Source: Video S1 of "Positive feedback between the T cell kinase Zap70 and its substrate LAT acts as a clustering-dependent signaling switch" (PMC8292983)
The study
The authors build blue-light-controlled versions of Zap70 and LAT, express them in cells and ask how the way the two proteins are assembled affects signaling.

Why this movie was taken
It is a test of the tools in NIH 3T3 mouse fibroblasts. Grey signal is TagRFP-SspB-Zap70. The same cells express membrane-localized LAT fused to iLID (which binds SspB in blue light) and to the FUS N-Cry2 optoDroplet tag. In iLID-Drop cells Cry2 is light-responsive; in iLID-Only cells a point mutation (D387A) makes it light-insensitive. Two confocal panels are side by side, apparently one per construct; they are unlabelled, probably iLID-Only left and iLID-Drop right. The printed clock runs from 0 to 300 s, with images stated every 5 s for 5 min. The blue box presumably marks illumination. White scale bars have no printed length. For TagRFP, the paper auto-scaled images before and after light separately, so overall brightness may not be comparable.

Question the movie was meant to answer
Does the distribution of tagged Zap70 change during blue light, and do the two panels differ?

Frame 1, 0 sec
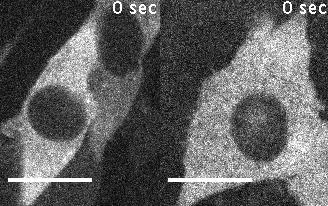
In these fibroblasts, Zap70 is in its resting state, dissolved in the cytosol and not visibly held at the membrane. In T cells, Zap70 docks on phosphorylated T cell receptor chains and phosphorylates the membrane adaptor LAT, whose phosphotyrosines then gather Grb2, SOS and PLCγ, often in clusters. Fibroblasts normally lack this receptor pathway, so they allow the engineered parts to be tested largely on their own. In the dark, iLID hides its SspB-binding peptide; blue light exposes it, so LAT-iLID at the membrane should capture SspB-Zap70. Where Cry2 is functional, light should also make the FUS-Cry2-tagged LAT self-associate, so the captured kinase could end up in clusters. With Cry2 D387A, only recruitment is expected.

TagRFP-SspB-Zap70 fills the cytoplasm in both panels, with no bright rim at the cell edges and no puncta, as expected if iLID is still closed. The nuclei are much darker, probably because a fusion of roughly 110 kDa crosses nuclear pores poorly. A neighbouring cell in the presumed iLID-Only panel is dimmer, probably from lower expression or less cytoplasm in the optical section. LAT itself is not shown, so its distribution can only be inferred from where Zap70 goes.

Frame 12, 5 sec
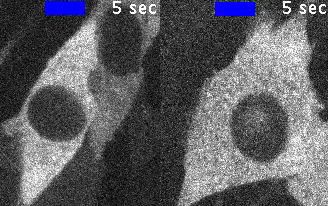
Blue light has just come on, but Zap70 has not visibly moved. TagRFP-SspB-Zap70 still fills the cytoplasm in both panels and is largely excluded from the nuclei, and neither panel shows a convincing membrane rim or puncta beyond the noise.

The photoswitch itself is unlikely to be the slow step. In other work, the LOV2 domain within iLID absorbs blue light and releases its helix well within a second, exposing the SspB-binding peptide. Zap70 must then diffuse to the membrane and be captured by LAT-iLID, which in a cell this size probably takes seconds. This image may therefore have been taken almost as illumination began, or the first captured molecules may be too few to stand out against the large cytosolic pool. Clustering would have to build further, through Cry2 and FUS self-association, so the lack of any difference between the panels does not yet test the two constructs.

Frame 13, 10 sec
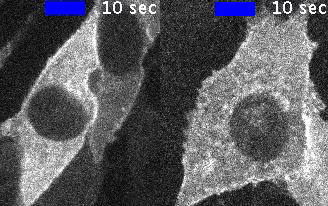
Light-activated LAT-iLID is now capturing Zap70 at the membrane. Within these 5 s, TagRFP-SspB-Zap70 has formed a thin rim along the cell edges in both panels, and it is strongest where two membranes probably lie side by side: the border between the two cells in the presumed iLID-Only panel, and a seam beside the nucleus in the other. The cytoplasm has dimmed relative to these edges, most clearly in the presumed iLID-Drop cell, as expected if the kinase is drawn from the soluble pool. Image rescaling could alter overall brightness but would not create rims. Seconds are about what a protein this size needs to diffuse across the cytoplasm.

Perinuclear signal rises together with the rims: a patchy band around the nucleus in the presumed iLID-Drop cell, and a weaker patch between the nucleus and the cell border in the presumed iLID-Only cell. This is perhaps Zap70 bound to LAT on internal membranes such as ER or Golgi, and its presence in both panels means it need not involve Cry2. Discrete puncta are not yet convincing in either panel. The stronger depletion could simply reflect more LAT per Zap70, and is not yet evidence of Cry2 activity.

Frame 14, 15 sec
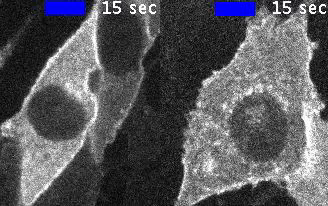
LAT-iLID is still capturing Zap70, and membrane binding is gaining on the soluble pool. The TagRFP-SspB-Zap70 rim is now sharper and more continuous along the free edges of both main cells, and the dimmer neighbour in the presumed iLID-Only panel is outlined more clearly too, so recruitment also works where the tagged kinase appears scarcer. Much Zap70 remains in the cytoplasm, so capture is incomplete.

In the presumed iLID-Drop cell, the perinuclear patches have strengthened into a broken arc hugging the nucleus, with another concentration deeper in the cytoplasm. Their persistence and growth support real binding sites, probably LAT in transit through ER, Golgi or endosomes; in T cells, much LAT is also found in intracellular compartments (PMC7916135). The presumed iLID-Only cell keeps a weaker patch on one side of its nucleus, so internal LAT probably captures kinase there too. The stronger arc could be early Cry2-FUS clustering, but more LAT held on internal membranes would look similar. The patches are still too diffuse to call droplets.

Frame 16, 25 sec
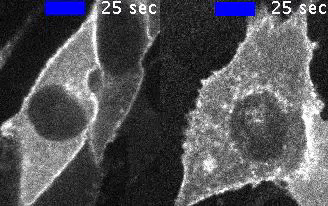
Zap70 is still shifting from the cytosol onto LAT-iLID, but more gradually than when the rim first appeared. TagRFP-SspB-Zap70 stands out more at the cell edges as the cytoplasm dims in both panels, and the dim neighbour in the presumed iLID-Only panel shows the same shift. Considerable kinase stays soluble, perhaps because binding sites are limited or capture is reversible.

In the presumed iLID-Drop cell, the perinuclear arc holds its place and narrows, which fits membranes hugging the nucleus. The deeper concentration has tightened into one compact spot, and small grains stand out around it. This could be Cry2-FUS-driven gathering of LAT, or a LAT-bearing organelle emerging as the cytosol clears. A patch within the nuclear outline was already faintly present in the dark, so it is probably cytoplasm lying over or folded into the nucleus; it now gains grains like the rest of the cell interior, which fits LAT-bearing membranes there.

The presumed iLID-Only cell keeps its smaller perinuclear concentration, so internal LAT need not imply Cry2 activity.

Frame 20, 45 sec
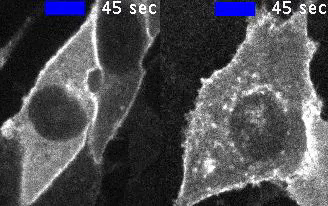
The presumed iLID-Drop cell is now concentrating Zap70 into discrete puncta, while the presumed iLID-Only cell mainly keeps its smooth membrane recruitment. In the former, the cytoplasm has dimmed further, the faint grains beside the nucleus have become distinct spots, and the perinuclear arc looks more beaded. The compact deeper spot now resembles a lumpy group with small satellites, more like several neighbouring bodies than one droplet.

Zap70 is probably reporting where its LAT partner gathers. In other work, light-induced Cry2 clusters can form within seconds with favourable tags (PMC5482817), and FUS strengthens such assembly, so the timing fits light-driven clustering. But the internal signal has climbed in step with the rim since the light came on, with no separate delay, as it also would if Zap70 were simply being captured on LAT already sitting on internal membranes. Most spots lie inside the cell rather than along its still largely continuous edge, so LAT-bearing endosomes or Golgi could contribute. The presumed iLID-Only cells lose cytosolic signal only slightly over these 20 s, and one small spot persists in the dim neighbour, so puncta alone do not prove Cry2 activity.

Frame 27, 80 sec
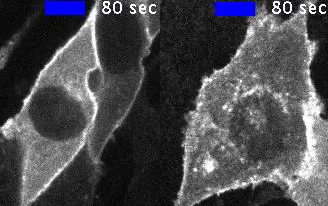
Zap70 recruitment is levelling off, and the main change is now how the bound kinase is arranged inside the presumed iLID-Drop cell. Rim signal relative to cytosol still rises by roughly a tenth in both panels over these 35 s, far less than in the first 45 s, so capture by LAT-iLID and release are probably approaching balance, with a soluble pool remaining.

In the presumed iLID-Drop cell, the lumpy deep group has brightened and rounded into a more compact body, with a small neighbour, also brighter, still separate. Droplet coalescence could do this, but so could vesicles gathering. The perinuclear arc keeps its place, and a beaded strand now runs outward from it, which looks more like LAT on Golgi, ER or endosomal membranes than free round condensates. About a third of the scattered spots have left their places or faded since 45 s while the total number stays level; many are probably mobile vesicles or leave the optical section.

The presumed iLID-Only cells stay smooth, and the neighbour's small spot has faded. The panel difference thus holds, but mostly on internal structures, so it does not isolate Cry2 activity.

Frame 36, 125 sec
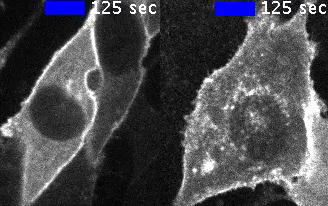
Zap70 recruitment is now close to a steady state: the balance between rim and cytosol barely changes in either panel under continued blue light. A steady rim need not mean fixed molecules, since in other work iLID-SspB binding is reversible, so Zap70 is probably still exchanging with the soluble pool.

In the presumed iLID-Drop cell, the deep body and its small neighbour stay separate throughout these 45 s. The body looks lumpy again, so the rounding I described at 80 s did not last. Two freely liquid droplets might have fused if they touched, but these may never have met, and gel-like clusters or a group of endosomes would also stay apart. The perinuclear arc stays anchored but breaks into beads, with a pair of spots persisting at one end, while smaller grains come and go. This suits clusters held on internal membranes.

The presumed iLID-Only cell stays smooth apart from its perinuclear patch, now slightly clearer, again showing that internal signal does not require Cry2.

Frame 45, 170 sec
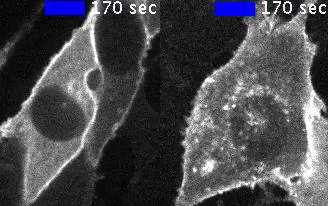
Zap70 remains near steady state on LAT-iLID, with no clear further loss from the cytosol in either panel. The cells keep remodelling: small protrusions change shape, the presumed iLID-Only cell's tail draws in slightly, and a small gap at the junction between the presumed iLID-Drop cell and its neighbour widens. The TagRFP-SspB-Zap70 rim stays continuous along the free edges, so recruited kinase follows the moving membrane.

In the presumed iLID-Drop cell, the internal clusters show no clear coarsening. The perinuclear arc and the pair of spots at its end hold their places, while the beads between them keep rearranging. The deep body stays lumpy and its small neighbour remains separate and about as bright. Freely mixing liquid droplets would tend to become fewer, larger and rounder. Tethering to membranes, gel-like assembly or an endosome group would each resist this.

The presumed iLID-Only cell's perinuclear patch has loosened into a grainier zone, and its neighbour shows a few faint spots, probably Zap70 on LAT-bearing vesicles. Punctate signal is still far more abundant in the iLID-Drop cell, but differences in LAT expression or trafficking remain possible causes.

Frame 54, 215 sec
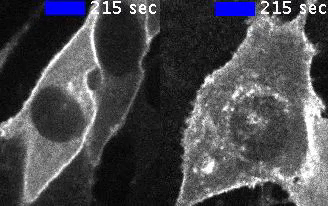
Zap70 recruitment stays near steady state, with rims and remaining cytosolic signal little changed in both panels. What changes is the internal membrane-like pool in the presumed iLID-Drop cell. The perinuclear arc, beaded earlier, has filled in to more continuous strands, two running side by side along part of the nucleus. Separate liquid droplets would not be expected to line up this way, whereas Golgi ribbon or ER would, so Zap70 is probably bound to LAT on such membranes, with or without Cry2-FUS clustering there.

The deep body and its small neighbour remain separate, and so do the pair of spots at the arc's end, which keep their brightness and spacing. Scattered puncta stay about as numerous and as distinct, so clusters are still not clearly growing, merging or dispersing.

The presumed iLID-Only cell's perinuclear zone has gathered into a small, bright group again, while its neighbour's faint spots have largely gone, which fits mobile LAT-bearing organelles rather than Cry2-driven assembly.

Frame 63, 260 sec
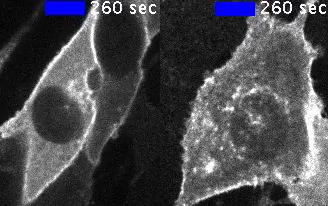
Recruitment at the free cell edges stays near steady state, while Zap70 on internal structures keeps rearranging in both panels. In the presumed iLID-Drop cell, the pair of spots at the end of the perinuclear arc evens out in brightness and links into a short bar by about 245 s, which stays elongated for the next 15 s. A freely liquid droplet this small would probably round up faster, so this looks more like touching gel-like clusters or LAT on a short membrane tubule. The arc holds its place and strength, and the deep body becomes slightly more ragged, with its neighbour still separate. Growth or coarsening is still not evident.

In the presumed iLID-Only cell, the perinuclear group spreads and brightens into a grainy network between nucleus and cell border. Zap70 is probably reporting LAT on Golgi or recycling endosomes there, though a slight focus change could contribute. Beside this network, the labelled border with the neighbour, smooth until now, becomes kinked and beaded, probably local remodelling of the two membranes. The contrast between the panels is therefore narrowing near the nucleus, but scattered puncta remain more abundant in the iLID-Drop cell.

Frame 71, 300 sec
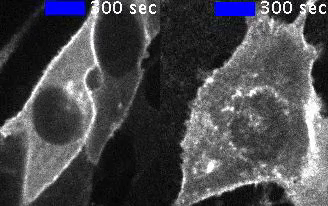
Zap70 ends the five minutes in the same near-steady state: blue light holds it on LAT-iLID, with rims along the cell edges and a soluble pool remaining in both panels.

In the presumed iLID-Drop cell, the short bar beside the perinuclear arc tilts slightly but stays elongated, now for about a minute, which further favours a membrane tubule or gel-like clusters over a freely liquid droplet. The arc remains anchored, the deep body shrinks slightly to a bright core with grains around it, and the patch over the nucleus loosens and dims. Clusters rearrange without clear coarsening.

In the presumed iLID-Only panel, the perinuclear signal keeps strengthening and ends brighter and more extensive than at 260 s, with its brightest part gathered at one end. The kinked cell border beside it smooths out again, and a distinct spot brightens in the neighbour, probably a LAT-bearing vesicle. Internal capture therefore still develops after the rim has settled, in the panel thought to lack active Cry2; more LAT-bearing membrane moving into the optical section would look the same.

Light thus clearly redistributes Zap70 in both panels, with more internal puncta in the presumed iLID-Drop cell. With so few cells, LAT unseen and no return to darkness, the movie cannot assign those puncta to Cry2 or show reversibility.

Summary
In this system, blue light opens iLID so that membrane-anchored LAT-iLID can capture SspB-tagged Zap70. Functional Cry2 with FUS should also make LAT self-associate. At 0 s, Zap70 was soluble in the cytoplasm and largely excluded from nuclei. At 5 s, just after illumination began, it had not visibly moved. By 10 s it rimmed the cells in both panels, and perinuclear signal rose at the same time, strongly in the presumed iLID-Drop cell and weakly in the presumed iLID-Only cell. The rim reached about half its final contrast by 20 to 25 s. The cytosol cleared further in the presumed iLID-Drop cell, where internal signal rose in step with the rim and puncta were distinct by 45 s. From about 80 s, recruitment was near steady state: rims persisted and a soluble pool remained, probably because binding sites are limited or capture is reversible. Until 300 s, internal structures rearranged without clear coarsening. The perinuclear arc stayed anchored and two spots linked into a bar by about 245 s. The presumed iLID-Only cells stayed smoother, with occasional spots and a perinuclear group that changed shape and strengthened from about 250 s to the end.

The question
Partly answered. Zap70's distribution clearly changes during blue light: the soluble signal at 0 and 5 s becomes membrane rims at 10 to 15 s in both panels, a pattern that brightness scaling cannot create. The panels also differ. At 45, 80 and 170 s, the presumed iLID-Drop cell has many more internal puncta and appears to lose more cytosolic signal, although the perinuclear contrast narrows by 260 to 300 s. The movie does not show that Cry2 causes this difference. Panel identity is inferred, very few cells are shown, LAT is unseen, and LAT on Golgi or endosomes could look similar; the lack of a delay between rim and internal signal fits that too. There is no dark recovery, so reversibility is untested.

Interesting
1. Zap70 gathers on an anchored perinuclear arc in the presumed iLID-Drop cell and more weakly near the nucleus in the presumed iLID-Only cell, both from 10 s, as the rims form. LAT may also recruit kinase on internal membranes. Location is fairly certain, organelle identity is not. Test: image labelled LAT with Golgi, ER and recycling-endosome markers, before and during light.

2. The internal clusters do not visibly coarsen: the number of puncta stays level from about 50 s, and the bar stays elongated for about a minute. This suggests membrane tethering or gel-like assembly more than free liquid droplets; moderate confidence. Test: photobleach spots, track them faster in three dimensions, and compare Cry2 D387A at matched LAT expression.

3. The presumed iLID-Drop cell's edge looks more spiky at 15 s than at 0 s. Recruitment may only reveal existing protrusions, which I think likelier, but light or signaling could promote them; low confidence. Test: use an independent membrane marker, kinase-dead Zap70, and light without iLID.

